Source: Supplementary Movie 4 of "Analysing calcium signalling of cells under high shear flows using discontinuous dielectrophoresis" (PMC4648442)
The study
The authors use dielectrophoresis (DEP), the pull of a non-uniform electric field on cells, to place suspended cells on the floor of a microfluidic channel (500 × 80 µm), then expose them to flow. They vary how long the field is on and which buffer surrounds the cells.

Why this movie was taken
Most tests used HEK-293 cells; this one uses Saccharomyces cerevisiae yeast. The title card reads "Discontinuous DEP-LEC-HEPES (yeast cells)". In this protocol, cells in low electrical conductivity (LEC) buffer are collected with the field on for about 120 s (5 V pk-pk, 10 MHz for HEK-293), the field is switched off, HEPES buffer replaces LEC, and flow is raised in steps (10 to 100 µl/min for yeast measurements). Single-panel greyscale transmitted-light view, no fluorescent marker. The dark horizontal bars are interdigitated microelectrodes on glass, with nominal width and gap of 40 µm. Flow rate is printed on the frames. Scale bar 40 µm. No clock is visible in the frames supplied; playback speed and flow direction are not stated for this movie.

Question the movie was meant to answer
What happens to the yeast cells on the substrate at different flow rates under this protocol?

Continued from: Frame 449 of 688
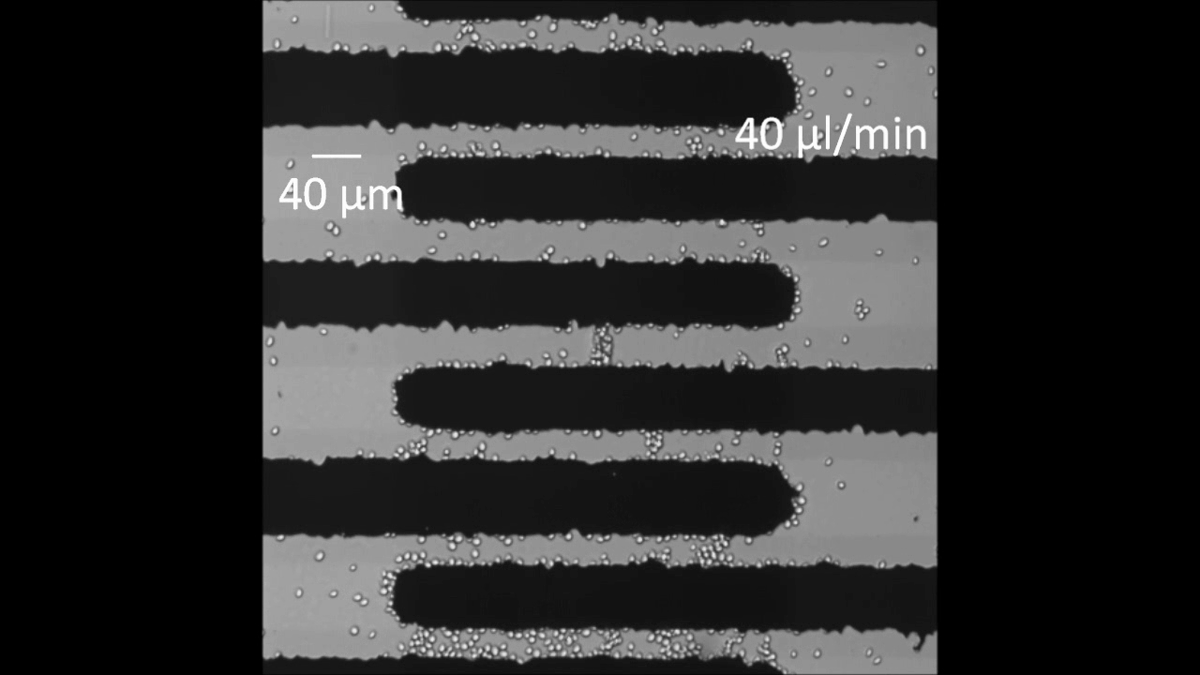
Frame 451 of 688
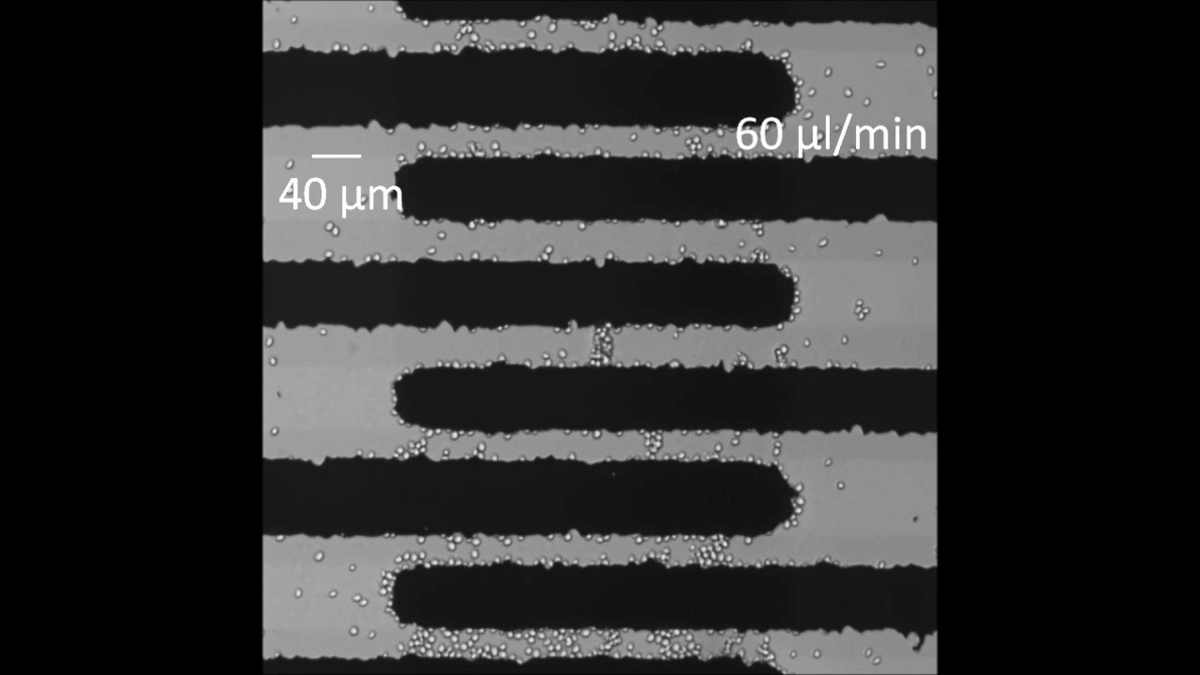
Wall adhesion survives the step to 60 µl/min almost intact. I estimate that wall shear rises by half, to about 1.8 Pa, with several hundred piconewtons of drag per cell plus a torque tending to roll it. Yet solitary cells on bare glass, the four-cell cluster, tip caps, bridging column and crowded gap keep their places relative to the metal. Fewer cells leave than at the earlier steps, which fits the weakest holders having already gone.

The clear exception is one cell on a finger edge, in the next gap upstream of the bridged one, which has gone after holding through every lower flow. It sat in contact with the metal and not on a neighbour, so perching on other cells is not the only route to failure. A slight shift of the whole view suggests an edit here, so delayed failure at 60 µl/min remains untested.

The population also gains. A bright cell, or a small group, now sits on the downstream-facing side of the bridged gap's lower-flow corner, on a ragged finger edge that was bare at 10, 20 and 40 µl/min. It is a new arrival, caught or settled out of sight, but must persist to count as firm attachment. The streaking yeast beyond one fingertip has gone without lodging.

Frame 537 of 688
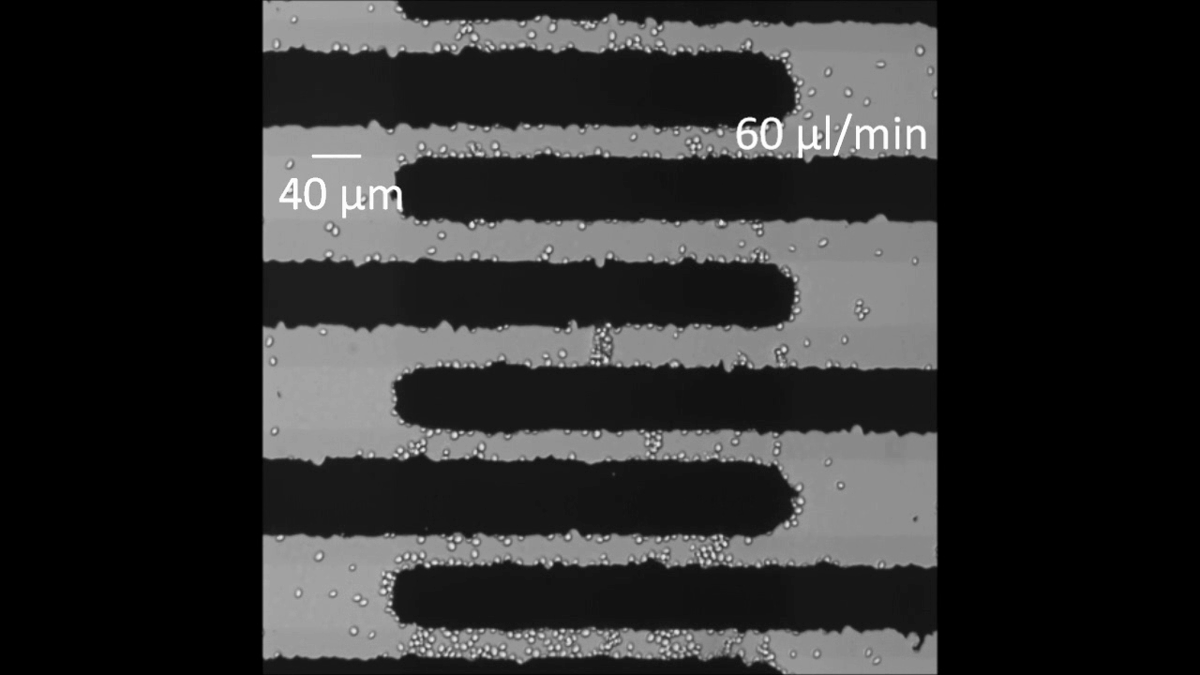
The attached yeast hold through this sustained stretch of 60 µl/min, which supplies the test of delayed failure missing at the step. The edge rows, tip caps, bridging column, four-cell cluster and solitary cells on bare glass keep their places, with no visible rolling, creeping or loss. The wall contacts therefore seem able to carry several hundred piconewtons without progressive peeling, probably because many weak wall-surface interactions share the load, though the real duration remains unknown. The cells also keep their outlines, as expected of turgid cells in a stiff wall.

The newcomer on the finger edge in the bridged gap stays throughout. That edge was bare before this flow, so a cell has attached during the flow series, though whether in fast flow or in a pause hidden by the edit is not shown.

The visible traffic has changed in kind. Instead of streaks, a few soft, broad patches drift steadily downstream, roughly 10 µm per frame, and none lodges. Cells in mid-stream should be far faster, so these are probably yeast or other particles out of focus close to the channel roof, where fluid is also slow.

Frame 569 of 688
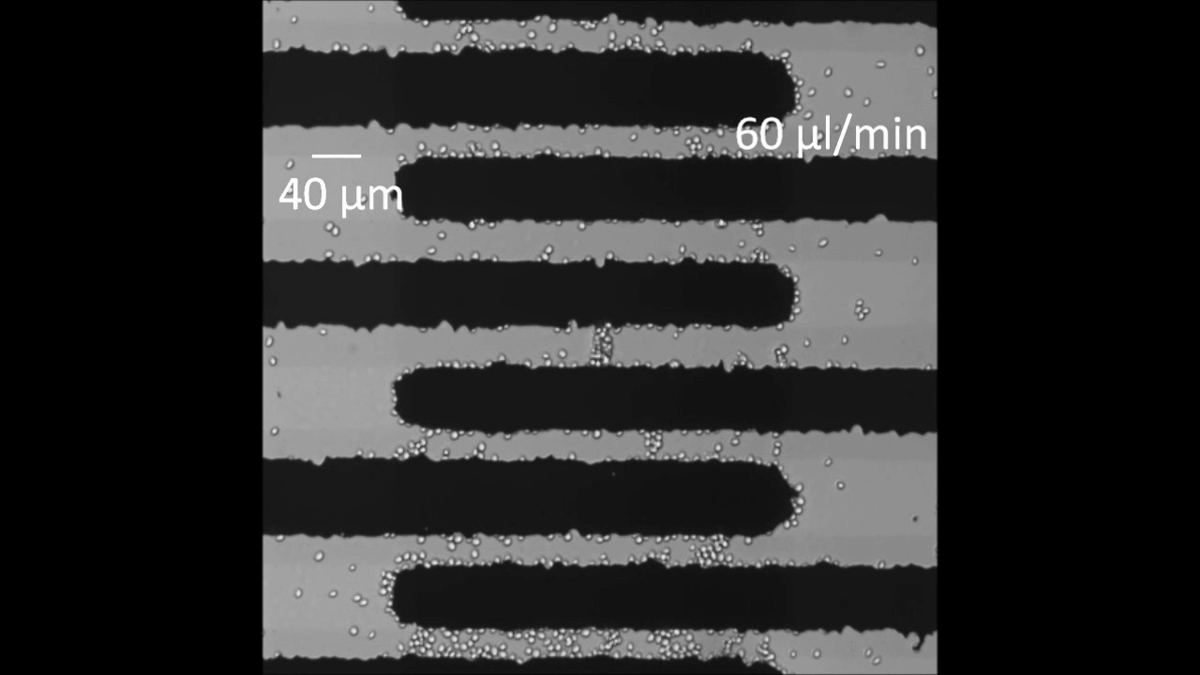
The yeast do not visibly respond over this further stretch of 60 µl/min. Every resident I can follow keeps its place, including the four-cell cluster and lone cells on bare glass, the tip caps and the bridging column, so wall adhesion still balances the drag with no sign of delayed peeling. Short stacks that project from the finger edges into the gaps also keep their shape. Their outer cells are therefore either gripping the glass themselves or held by wall-to-wall contacts as firm as those to the substrate; this view from above cannot separate the two.

The newcomer in the bridged gap remains too, so it is now firmly held. Soft, faint patches still drift downstream over the open glass at a steady, slow pace and leave no cell behind. This continues to suit yeast or other particles out of focus near the roof better than cells in mid-stream, although they are too indistinct to identify.

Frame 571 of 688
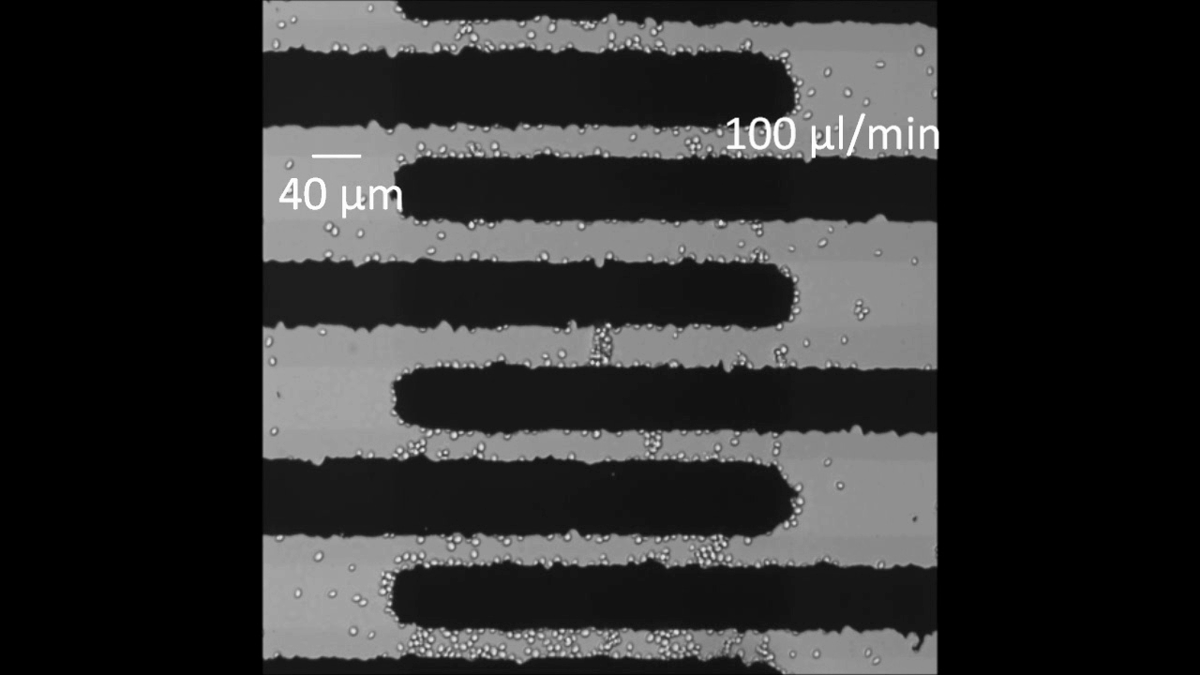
Wall adhesion carries nearly every resident yeast through the change to 100 µl/min, the highest flow, where I estimate about 3 Pa and more than half a nanonewton of drag per cell. The tip caps, bridging column, crowded gap and exposed four-cell cluster keep their places without rolling.

Turnover is small, and arrivals outnumber losses. One cell of a pair at a finger edge is missing; it was the outer one, standing off the metal and probably resting partly on its neighbour. Meanwhile, at least five cells are new: three on bare glass, including one beside an elongated, probably budded, resident, and others at a finger edge and against a lone cell in a gap. At an estimated mean flow of 40 mm/s, a freely carried yeast would blur, so their sharp outlines suggest they are attached, or at least stationary. They may have settled during time hidden by an edit, perhaps while flow was being adjusted. Together with the newcomer at 60 µl/min, they weaken my earlier idea that lodging needs a prior field-driven hold. Delayed failure at this load remains untested.

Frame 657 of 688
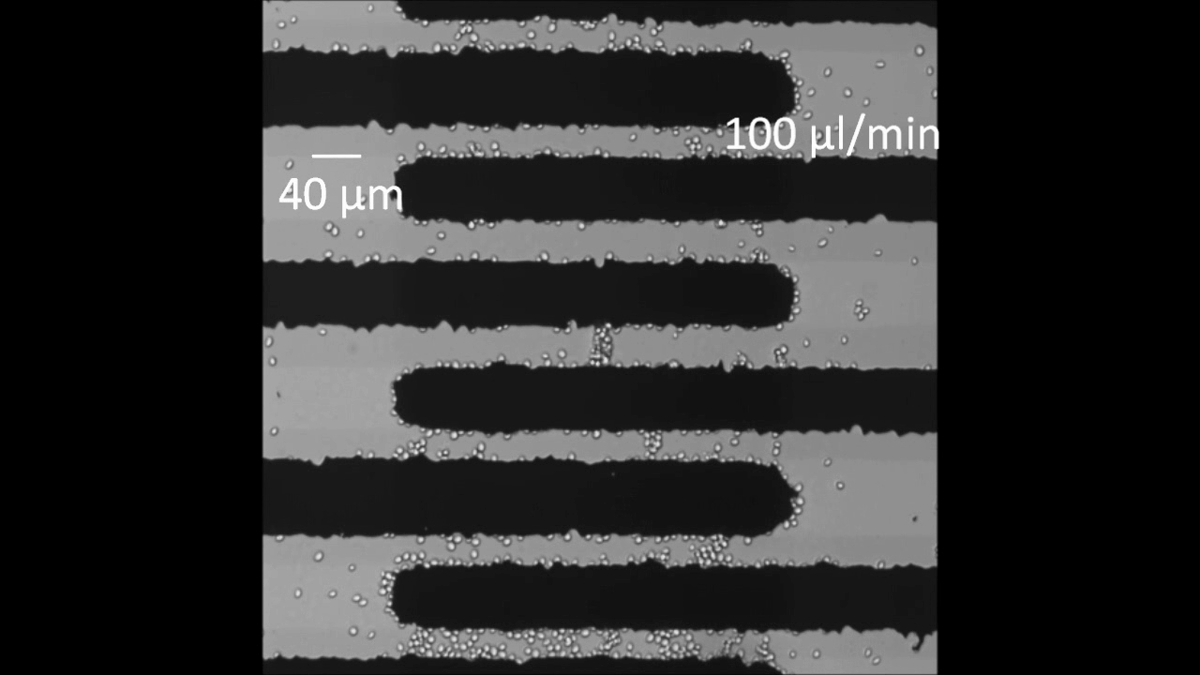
The yeast keep their hold at 100 µl/min. The bridging column, tip caps, crowded gap, short projecting stacks and exposed four-cell cluster show no visible loss, rolling or rearrangement, so the delayed-failure test left open at the step shows no failure either, at my estimated 3 Pa. Cells on open glass and on both edges of the fingers hold alike, which again points to distributed wall adhesion rather than bracing or shelter. Any peeling must be too slow to register in this clip, whose real duration is unknown.

The single cells that appeared near the fingertips also stay put, including the one beside the elongated resident, so they are attached. This weakens my suggestion that firm lodging requires being held first by the field, although when and how they landed remains hidden.

No travelling yeast are distinguishable now, so here the flow itself rests on the printed rate. Nor do buds visibly enlarge, as expected if the clip is short compared with yeast growth.

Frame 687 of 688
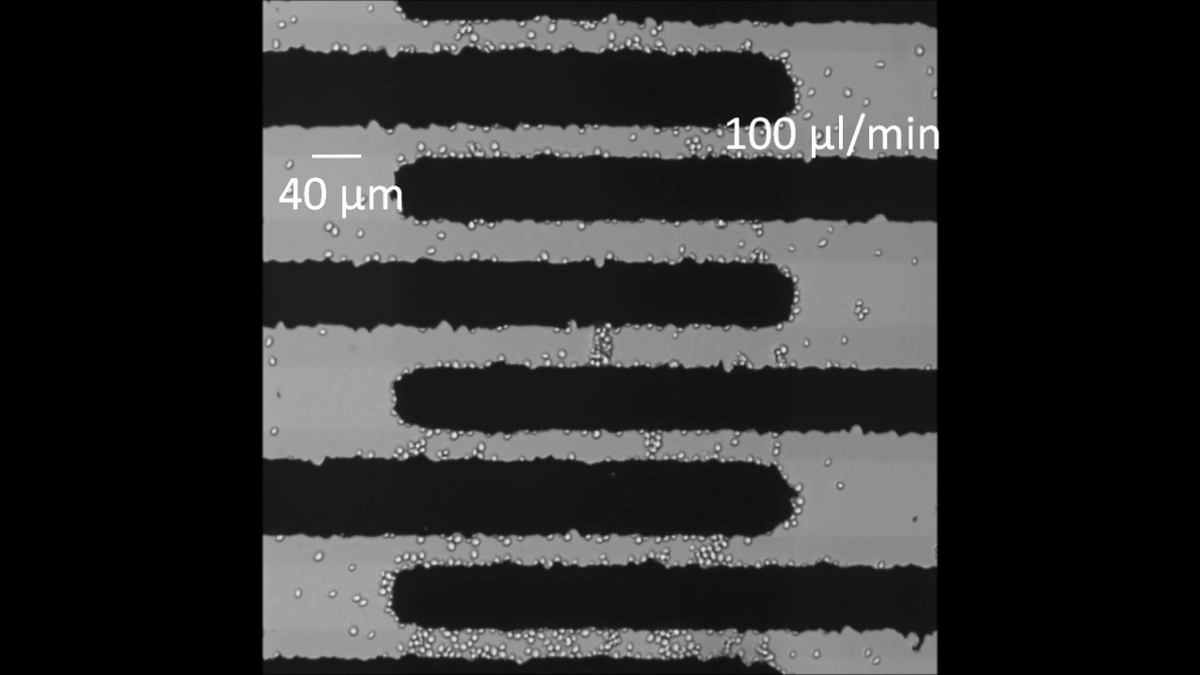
The yeast end the movie still anchored at 100 µl/min. Tip caps, edge rows, the bridging column, the crowded gap, the four-cell cluster and the late-arriving singles all keep their places, with no rolling or peeling. Wall adhesion still balances my estimated half-nanonewton or more of drag per cell. A soft patch drifting slowly downstream near the end, probably a particle near the roof, confirms that fluid is moving.

Across the steps, losses shrank as flow rose: between fifteen and twenty at 20 µl/min, a few at 40, then about one each at 60 and 100. That is what a population with a weak-gripping tail would do, and the anchoring strength of most cells was never reached; 3 Pa is only an estimated lower bound. The hold is probably passive, through mannoprotein contacts aided by the saltier HEPES, since it needs no visible spreading or shape change. Dielectrophoresis explains where most cells sit, while retention on open glass far from the edges argues against a residual field as the main anchor. The movie cannot show viability or signalling, or whether cells settled without a field would hold as well.

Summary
Dielectrophoresis sets where most yeast sit, and passive wall adhesion probably holds them once the field is off. At 10 µl/min (from frame 91), cells lined electrode edges, capped finger tips, bridged one gap and crowded another, as expected for positive dielectrophoresis of live yeast (PMC7281093), while others sat on bare glass. Mobile cells and one tumbling clump passed downstream over residents that did not move.

Between fifteen and twenty of several hundred residents were gone at the 20 µl/min step (frame 211), a few more at 40 (frame 331), and about one each at 60 (451) and 100 (571). Within each flow rate, residents neither left nor crept. Across the first two steps, a few shifted or pivoted, some toward the flow direction. New cells attached by 60 µl/min and by 100 µl/min, and stayed.

I estimate that wall shear rose from 0.3 to 3 Pa, so most contacts never reached failure. Frame numbers give order only; edits at each step hide time.

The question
Nearly all visible yeast stay on the substrate from 10 to 100 µl/min. Frames 211, 423, 537 and 687 show the same edge rows, crowded gap and four-cell cluster and most of the bridging column. Every loss falls at a flow change, where the movie is cut, and losses become rarer as flow rises.

The study's companion movies give context, though with HEK-293 cells. Under the same LEC-to-HEPES protocol those cells also stay, whereas with the field off and LEC retained the floor is almost bare by 60 µl/min. This supports a role for the buffer exchange, but no equivalent yeast movie tests it. Cells over the opaque metal are hidden, real durations are unknown, the field-off state comes from the protocol, and viability and signalling are not shown.

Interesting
First, lone yeast on open glass hold as well as most grouped cells. This suggests distributed wall adhesion, without bracing or shelter. In other work, adherent Flo11p-expressing strains stayed on glass up to about 13 Pa, with fewer left near 20 Pa (PMC13055298); this strain's adhesins are unknown. I am confident of the retention, less so of the mechanism. Compare field-free settling, heat-killed cells, adhesin mutants and varied ionic strength, raising flow until cells fail.

Second, one or more cells appear on a bare finger edge by 60 µl/min (frame 451), and at least five more by 100 (frame 571), all remaining to the end. Yeast may bind firmly without prior local capture by the field, or may have landed during a pause hidden by an edit. I am confident they persist, but unsure how they arrived. Continuous, time-stamped high-speed imaging with fresh labelled cells added after field-off would separate these.

Third, losses are largest at the gentlest step and favour outer members of groups, though some solitary and edge cells go too. This fits a population with a weak-gripping tail; cells perched on neighbours are probably over-represented in it. The hidden time at each step is a caution. Confocal imaging of wall-stained cells could relate substrate contact to detachment.

